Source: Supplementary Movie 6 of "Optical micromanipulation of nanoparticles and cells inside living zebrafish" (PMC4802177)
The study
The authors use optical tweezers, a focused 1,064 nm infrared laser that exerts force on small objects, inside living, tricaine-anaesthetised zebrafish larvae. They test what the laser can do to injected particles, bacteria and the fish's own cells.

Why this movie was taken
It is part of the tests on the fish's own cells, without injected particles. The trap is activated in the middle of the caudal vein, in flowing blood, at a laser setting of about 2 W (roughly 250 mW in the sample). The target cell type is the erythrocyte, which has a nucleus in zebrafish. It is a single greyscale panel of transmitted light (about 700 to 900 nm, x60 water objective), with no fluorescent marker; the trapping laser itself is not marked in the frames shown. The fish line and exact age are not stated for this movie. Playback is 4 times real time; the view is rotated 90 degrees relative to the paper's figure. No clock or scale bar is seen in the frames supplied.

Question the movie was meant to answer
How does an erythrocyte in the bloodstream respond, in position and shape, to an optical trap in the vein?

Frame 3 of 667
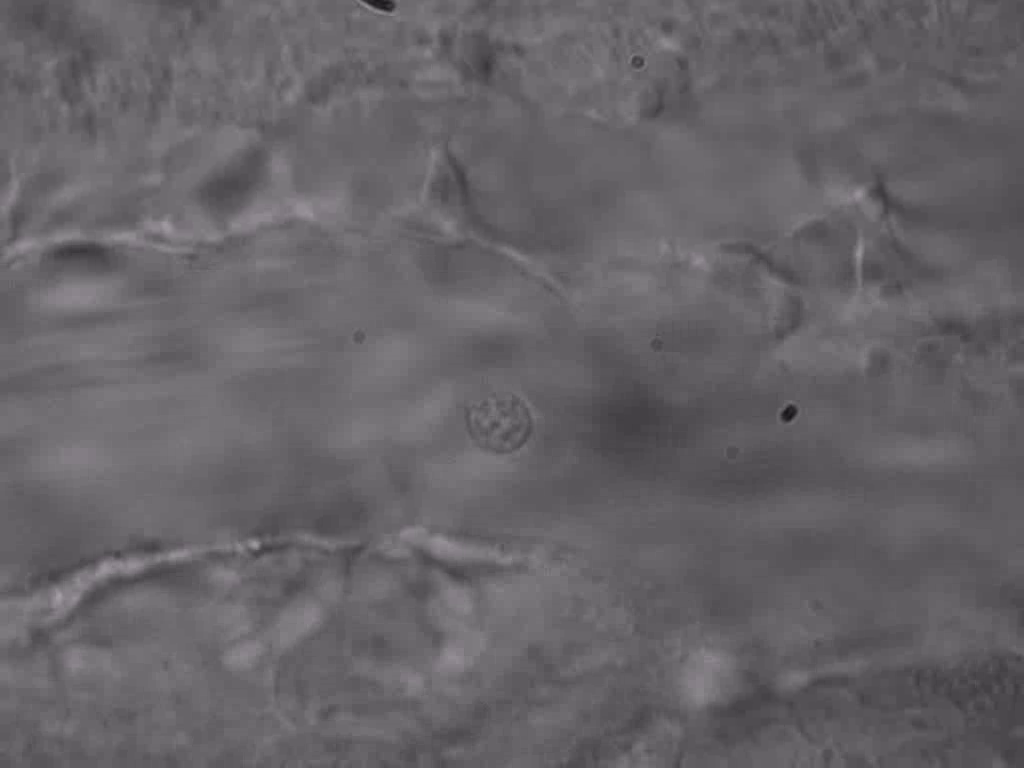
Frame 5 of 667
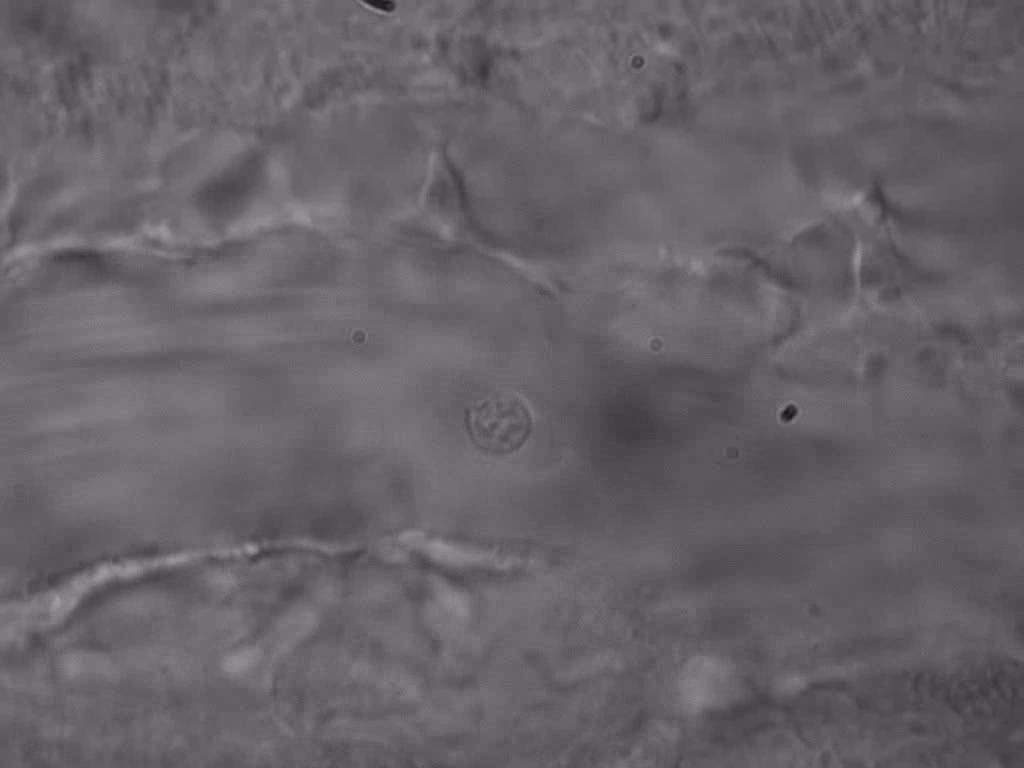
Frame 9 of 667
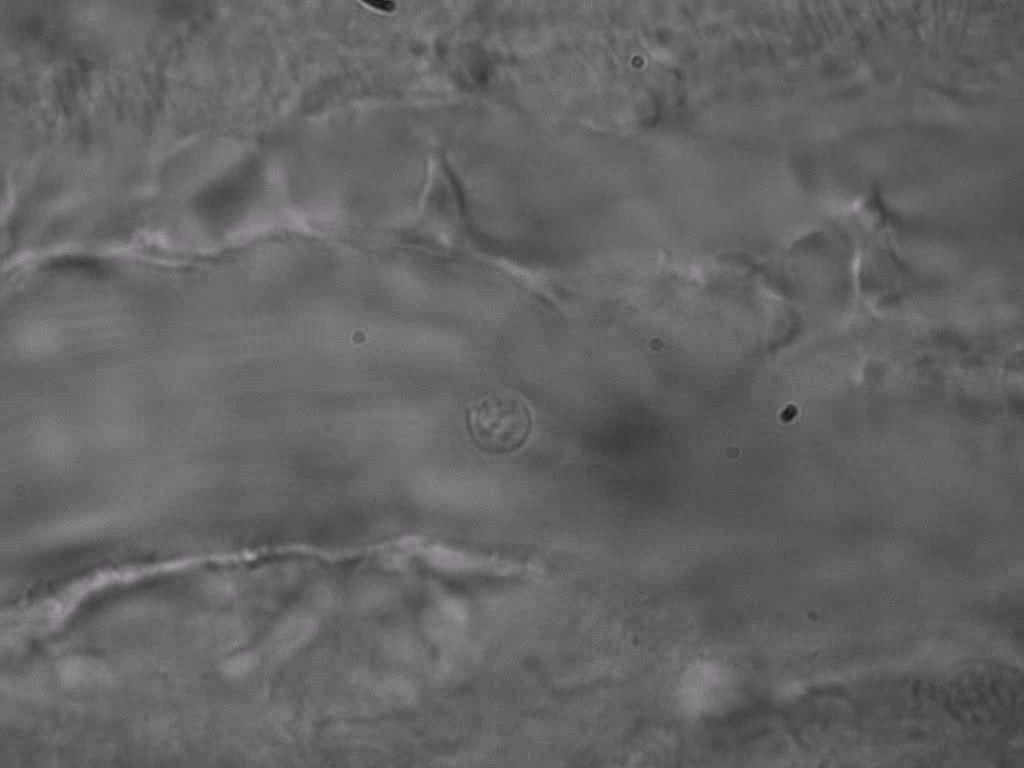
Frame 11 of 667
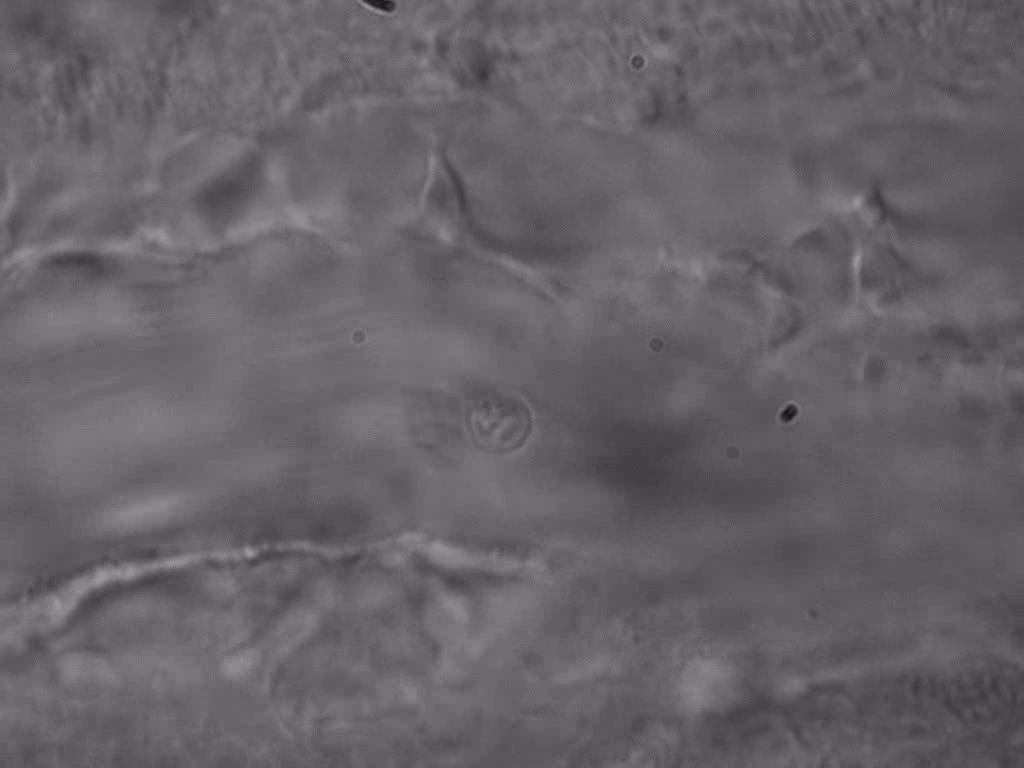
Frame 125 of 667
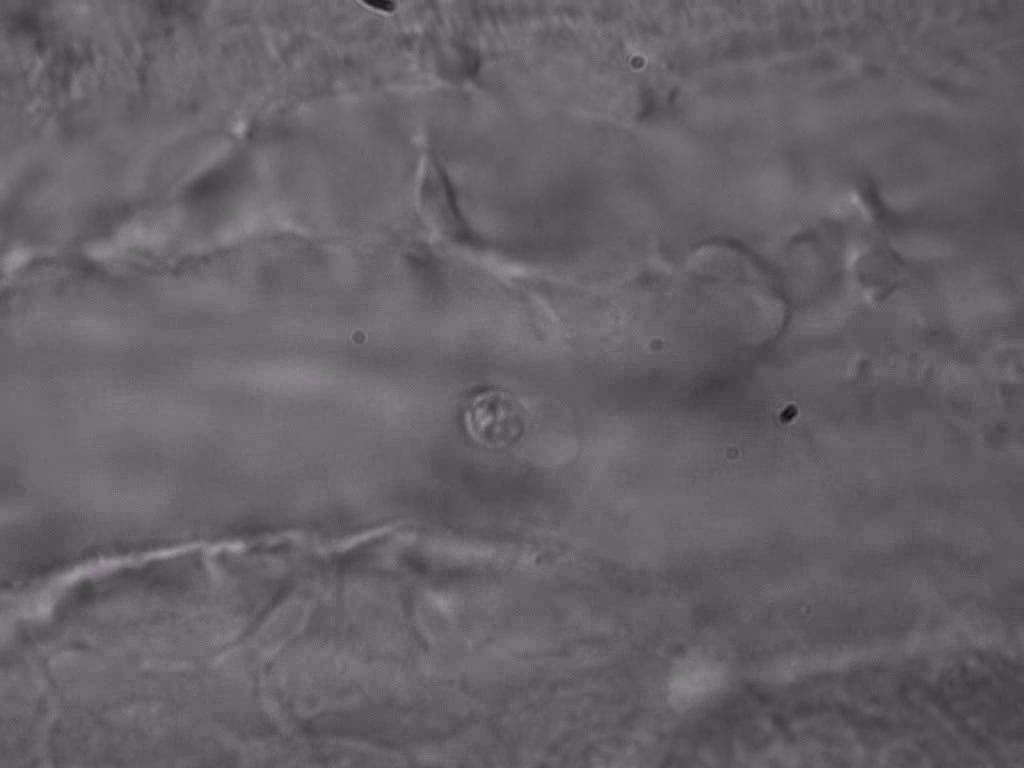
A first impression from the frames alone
The pale lobe grows while the cell is parked, before any transport, so it behaves like creep or swelling and not like an instant elastic stretch. Frames: only a faint edge is visible near frame 5. A short lobe is visible around frames 39-58 and a wide, clear one by frames 115-125, while the granular part has scarcely moved and blood streams past in the same rhythm. Inference: a purely elastic cell under roughly steady pulsatile drag would reach its length within a few beats. Growth over about ten beats instead suggests viscoelastic creep, gradual loss of cortical anchorage, or swelling from light or heat. Slow refocusing, which is also under way, could reveal an existing lobe and mimic growth.

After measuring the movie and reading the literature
Held blood cell's bag turns more than grows
In the one filmed zebrafish red blood cell held by a laser in flowing blood, a trailing bag is already there in the first frames, and its apparent growth while parked coincides with the cell turning toward the flow and with a change in imaging contrast, leaving only a small lengthening that some measurements do not show.

The tests that would decide the cause (z-stack, membrane marker, stopped flow, trap onset on film) cannot be run here, and all counts are from one cell in one movie.

When a zebrafish erythrocyte is held by its nucleus in flowing blood, the rest of the cell trails behind as a pale bag. The first reader saw it grow while the cell was parked, and inferred creep or swelling.

The bag is real, but it does not start from nothing. Averaging over heartbeats in the frame of the nucleus shows a lobe in frames 1-9, with its tip about 70 px from the nucleus centre. A ridge fit puts the tip at 71-73 px through frame 65 and 77-80 px by frames 97-135, with separated frame-bootstrap ranges. Other measurements disagree: the bright peak along the axis shows no trend, mid-lobe width does not clearly change, and one early ridge fit is no better than its null. So lengthening while parked is small at most.

What changes clearly is the view. Mainly between frames 65 and 91 the outline goes from oblique teardrop to round bag. Over the parked period the lobe swings about 15 degrees, and the nucleus turns the same way by 12-20 degrees, somewhat later. The rim contrast inverts, a sign of changing focus or tilt, while tissue drifts about 10 px. The nucleus does not slip downstream, so there is no hint of rising drag.

The best reading is early displacement of the cell body by drag, then a turn toward the flow, perhaps with roll. The turn is seen; drag as cause, and roll, are inferred. Movie 10 cells look round or lens-shaped, so roll could broaden the outline. Nuclear texture stays only partly correlated after rotation correction, which defocus could also cause.

Creep is not excluded. At frames 529-575, with matched rim polarity, the inner-edge tip is 86-89 px against 71 px early. That comparison spans transport and a changed pose. None of three other movies opened shows a cell held in strong flow.

The paper reports the bag, attributes it to drag and likens it to heat blebs, without kinetics; Figure 2a shows it. Drag elongation and viscoelasticity of trapped red cells are known. What is left is a single-cell timing detail, whose proposed creep or swelling cause is not supported.

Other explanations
1. Viscoelastic creep or gradual loss of anchorage (about 0.22). For: small tip gain while parked, larger bag late, no rising drag. Against: lobe present at frames 1-9, no trend in axial peak or mid-lobe width, coincident turn and contrast inversion. Trap onset is not filmed, so no creep curve can be built.
2. Pure refocusing of an unchanged lobe (about 0.15). For: rim inversion, upper-right wall sharpness falls, first ridge radius insecure. Against: in-plane turn is measured; trap and imaging share one objective, so wall refocus need not defocus the cell; lower-wall sharpness is flat; later size differs at matched polarity.
3. Swelling or heat bleb (about 0.08). For: the paper notes the resemblance to heat blebs; high laser power; late outline larger. Against: lobe is downstream from the start and swings toward the flow axis. Volume was not measurable.
4. Collision at frames 11-25 as trigger of the turn: not needed for the oblique pose, since the angle was already about 31 deg before it; untested as a trigger.

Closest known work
Nearest, opened: PMC4802177 (source). Same cell, bag and drag explanation. What is left: the bag is present from frame 1, its apparent growth coincides with a turn and contrast inversion, and it is larger late in the movie.
PMC7140472 (passages opened, review): elongation of optically trapped red cells at set drag velocities, elastic and viscoelastic deformation, mouse in-vivo trapping. Same physics; mostly human cells without nuclei, in vitro.
PMC13395187 (passages opened): red cells trapped and moved against flow in living zebrafish with a fibre probe; no bag kinetics in the passages read.
PMC13671685 and PMC9867239 (openings in search results only, not opened): models of red-cell shape and trapping.

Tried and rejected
Single-frame reading by eye (blood streaks). Polarity-free circle fit gave a radius jump from about 21 to 36 px, rejected because it switches from inner to outer edge when the rim inverts; replaced by fixed-polarity and ridge fits. First nucleus tracker drifted; replaced. Heartbeat folding showed no large pulsation of lobe length by eye, but 3-8 frames per phase cannot test elasticity. Flip null is valid only for early windows and failed to separate one of them, 27-35. Blood frame-difference energy is a crude flow proxy. Frame interval is uncertain, so rates are given in beats.

